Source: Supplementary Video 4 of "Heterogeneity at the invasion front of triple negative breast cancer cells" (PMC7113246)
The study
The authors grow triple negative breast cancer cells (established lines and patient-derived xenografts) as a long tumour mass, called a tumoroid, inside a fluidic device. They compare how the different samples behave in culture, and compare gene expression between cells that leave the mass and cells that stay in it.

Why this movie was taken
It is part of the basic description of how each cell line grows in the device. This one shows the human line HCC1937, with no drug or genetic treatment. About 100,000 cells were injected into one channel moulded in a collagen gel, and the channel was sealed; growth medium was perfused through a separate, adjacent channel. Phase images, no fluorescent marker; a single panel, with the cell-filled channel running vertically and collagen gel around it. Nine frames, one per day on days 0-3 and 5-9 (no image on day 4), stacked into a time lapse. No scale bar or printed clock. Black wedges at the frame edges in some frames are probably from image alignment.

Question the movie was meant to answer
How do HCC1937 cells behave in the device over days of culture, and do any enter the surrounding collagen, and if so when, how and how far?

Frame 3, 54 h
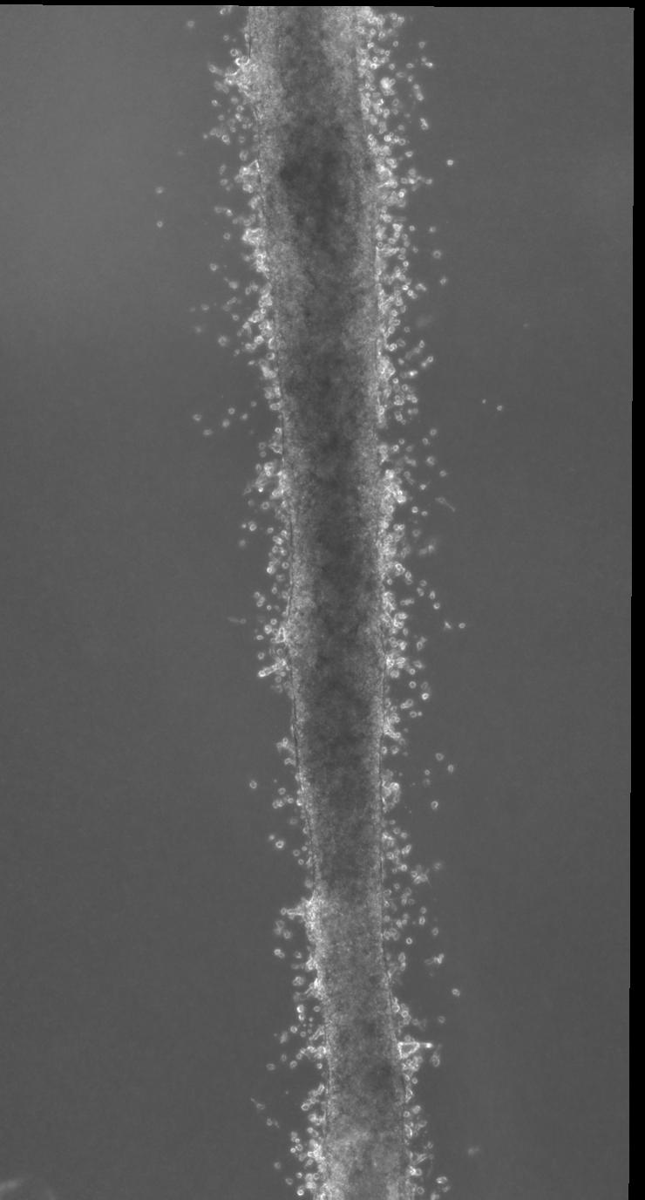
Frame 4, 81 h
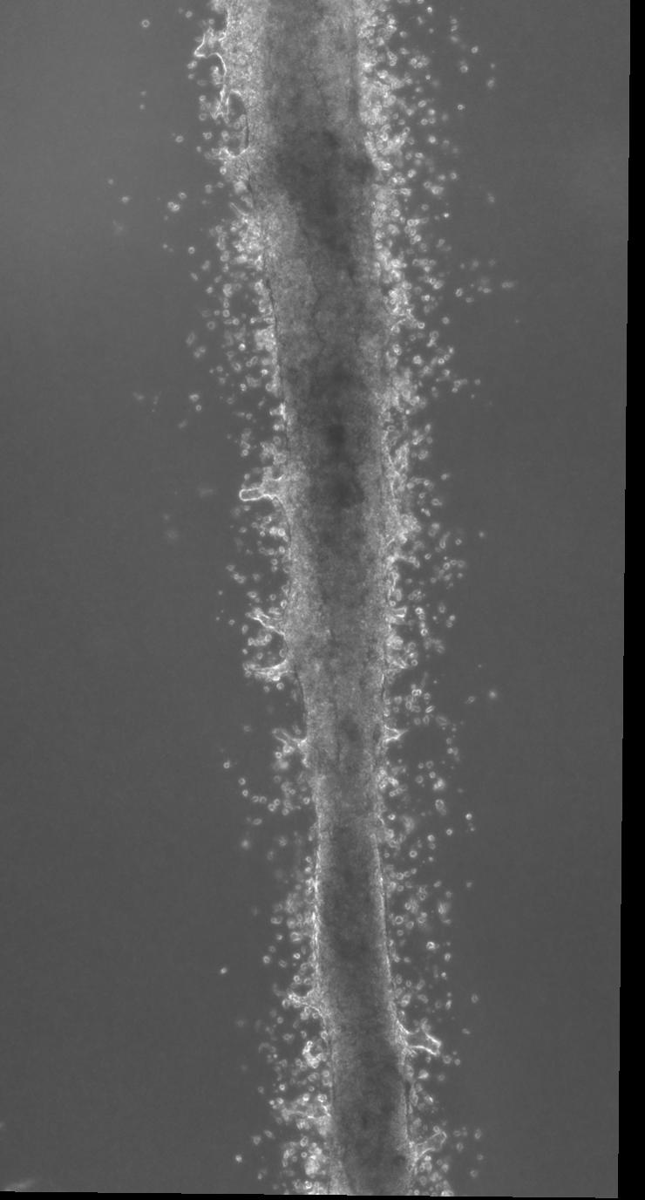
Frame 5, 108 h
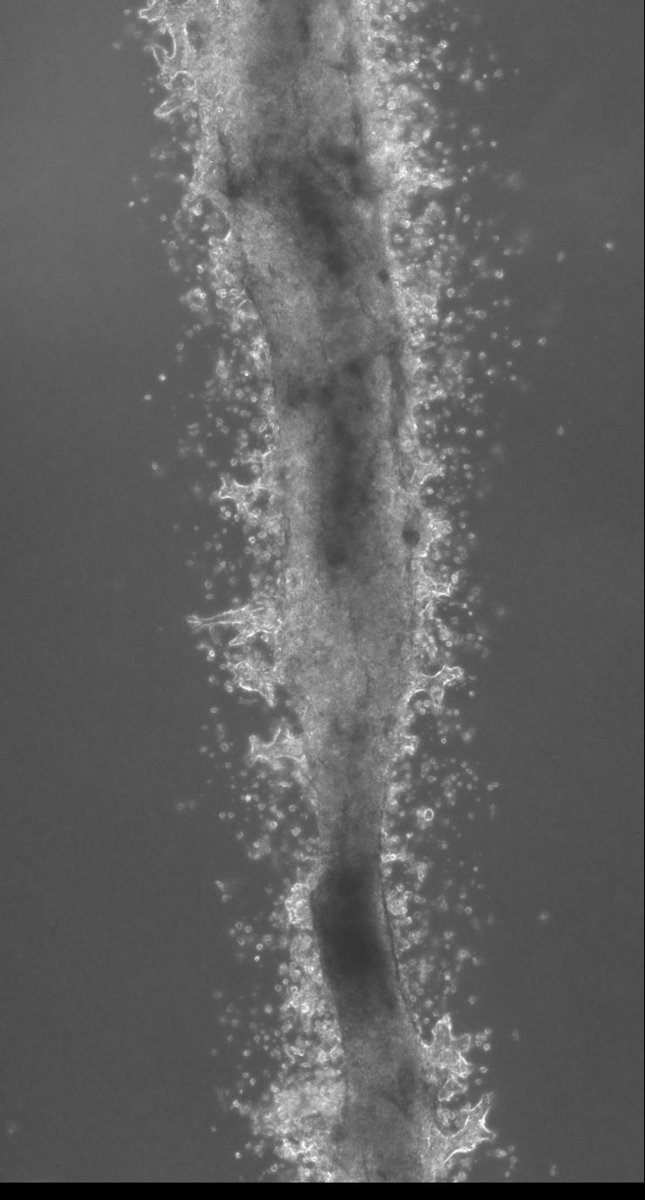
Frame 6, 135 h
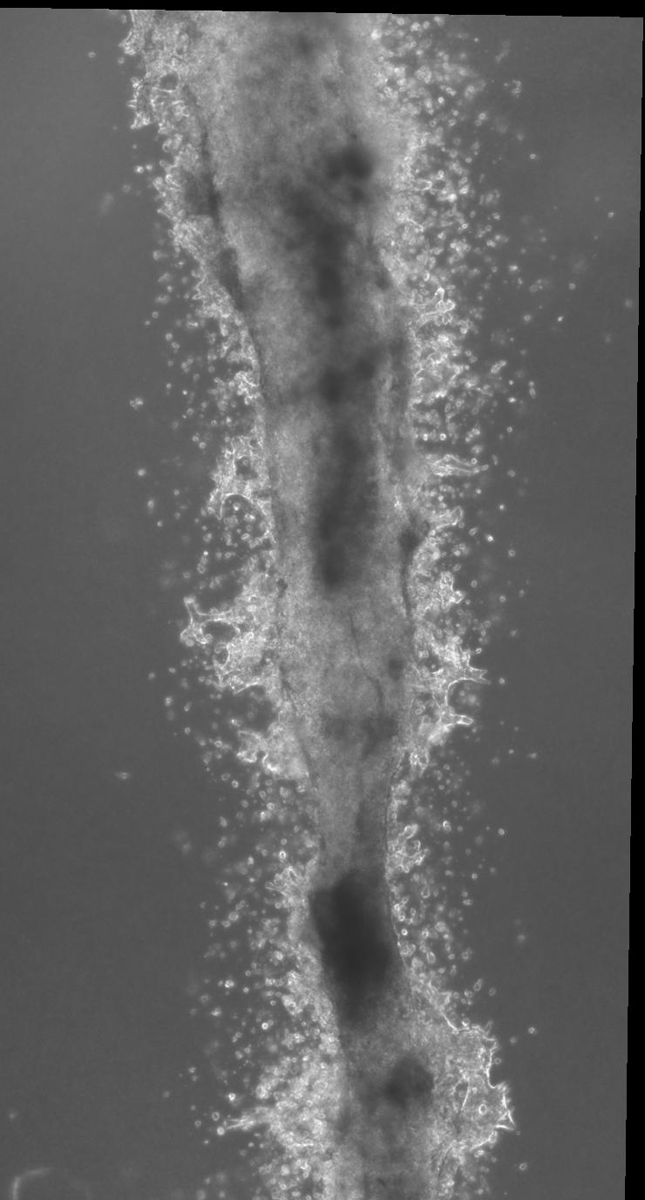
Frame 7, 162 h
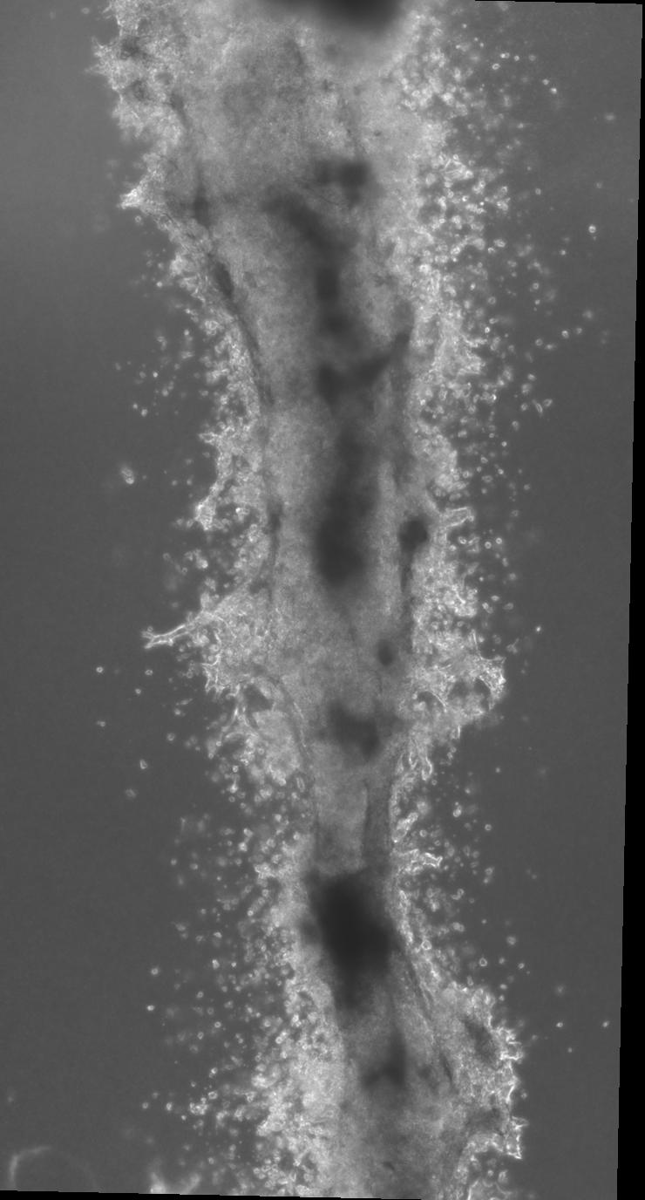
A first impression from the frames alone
Few single cells lie ahead of the smooth cohesive front. Seen: as the lower right bulge broadens, few single cells lie beyond its edge, while the opposite left flank at the same level carries a dense cloud of round singles and the right flank just above the bulge also has singles. The sparsity is clear from days 7-9. Inference: the cohesive edge may suppress shedding, overtake and absorb earlier singles, or pull the collagen ahead into a state that singles do not enter. This goes beyond the noted coexistence of two modes: locally they look mutually exclusive.

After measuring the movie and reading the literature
Few lone cells ahead of a cohesive bulge
Ahead of one solid bulge of breast cancer cells there are several times fewer lone cells than beside it, probably in part because the bulge advanced over cells that had left earlier, although cell fates were not followed.

The missing tests first: cell fates were not tracked (daily frames, one plane), PDX1 was judged by eye, and the matched-distance test was mixed. Everything below concerns one bulge in one HCC1937 device.

HCC1937 cells leave the channel as round singles, and by day 3 cohesive lobes also grow out of the mass. On the lower right two lobes join into a broad bulge by days 5-6. The first reader noted few singles ahead of it. The pixels agree in 5 of 5 frames from day 5: 3-5 singles within 60 px of the edge, against 16-23 on the right flank just above and 11-18 on the left at the same level. The direction holds at four segmentation settings. The edge is scalloped, not smooth, and the deficit is not there at days 2-3 in this form.

Why is the gel ahead nearly empty? At day 3 this flank was not bare: 19 singles on the right, 18 on the left, and 19 of 19 lay where the mass is at day 8. Bays holding round cells at frames 5 and 8 read as sheet one frame later. The edge reached the outer part of the neighbouring halo, and at that distance the right flank just above predicts 15 counts over five frames against 19 seen. Overrunning of the halo is therefore a plausible main cause. That the covered cells joined the sheet is untested.

The evidence against is substantial. Five of six references predict 31-54 counts at the same distance. The upper-right edge lies as far out and still has singles ahead. The bulge edge stalled from frame 7 to 9 with no new singles gathering. Reduced release from the cohesive edge could account for this and was not observed directly. There is no evidence on collagen.

As a general rule, exclusion fails: of five other movies, only PDX1 has comparable grown lobes, and they lie among many singles.

The source paper reports both single-cell and collective invasion in HCC1937 and a deforming channel; Fig. 1 and Supp. Fig. 3 do not address their local arrangement. The nearest opened paper finds singles near collective strands in mouse tumours, the opposite arrangement; others link cohesion or collagen density to fewer escapes. This is a modest single-site example of a known kind. Dense time-lapse of sparsely labelled cells in depth would separate overrunning from reduced release.

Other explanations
1. The cohesive edge releases fewer singles: about 30% as main cause, and it may add to overrunning. For: 5 of 6 matched-distance references show a deficit; no refilling during the stall. Across 60-px windows, front advance is negatively correlated with singles ahead at frames 6-9 (rho -0.35 to -0.66) but not at frames 4-5 (-0.16, -0.07); this also fits overrunning and is inflated by mask errors at upper left. The upper-left cohesive lobe is sparse at frame 8 (4 per 1e4 px2) but intermediate at frames 5-6 (11 and 9), and its mask fails at 7 and 9. Against: no deficit relative to the adjacent right flank; PDX1 lobes coexist with singles. Untested: release was not observed directly; no E-cadherin stain.
2. Local flank differences in gel, flow or halo: about 10%. For: the halo varies along the tube, and the right rows 1010-1130 were already poorer than the left at frames 3-4 (5 v 9, 8 v 12). Against: over y 960-1150 the flanks were equal at day 3 (19 R, 18 L).
3. Singles out of focus or off-frame: about 7%. For: one plane; rotated border cuts the right gel. Against: the right flank above is in focus in the same frames and the 60-px contrast remains.
4. Collagen pulled into a state singles do not enter: about 3%. Untested, no fibre image; a few round cells do lie beyond the edge.

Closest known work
Nearest opened: PMC6176993. In mouse mammary tumours detached single cells lie nearer collective strands than the main mass, and individualisation is inversely associated with E-cadherin. Same: both modes in one tumour. Differs: there the collective front is a source of singles; here few lie ahead of it. 
PMC8564056 (opened): MDA-MB-231 spheroids switch from single-cell scatter to collective protrusions between 2 and 3 mg/mL collagen; between gels, not between sites in one gel.
PMC12410839 (opened): in simulations strong cell-cell adhesion gives fewer, larger ruptures from a strand; microchannels.
PMC6109049 (opened): collagen concentration and TGF-beta shift H1299 cells between individual and cluster modes.
PMC5589910 (opened): the device paper, prostate lines; no such pattern in the passages read.
PMC7281339 and PMC6875428: abstracts only.
Left as new: only the local, within-gel deficit of singles ahead of one cohesive bulge in HCC1937. Six title-and-abstract searches found no paper on a front overrunning its own singles; that is a limited search.

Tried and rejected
A first mask from local texture merged halo and mass and was dropped. The replacement still merges dense singles with the mass and leaks into gel at upper left in frames 7 and 9, so the upper-left lobe is weak support and the window correlations are inflated. Uncapped left-flank counts included far objects in a wider field and were replaced by counts capped at 220 px. Mutual exclusion as a general rule was rejected on PDX1, by eye. Not run: counts in PDX1, cell tracking. My first draft contained a meaningless tally of sheets sampled in the other movies, now removed, and put overrunning at 65%; the 5 of 6 adverse references lowered it to 50%.

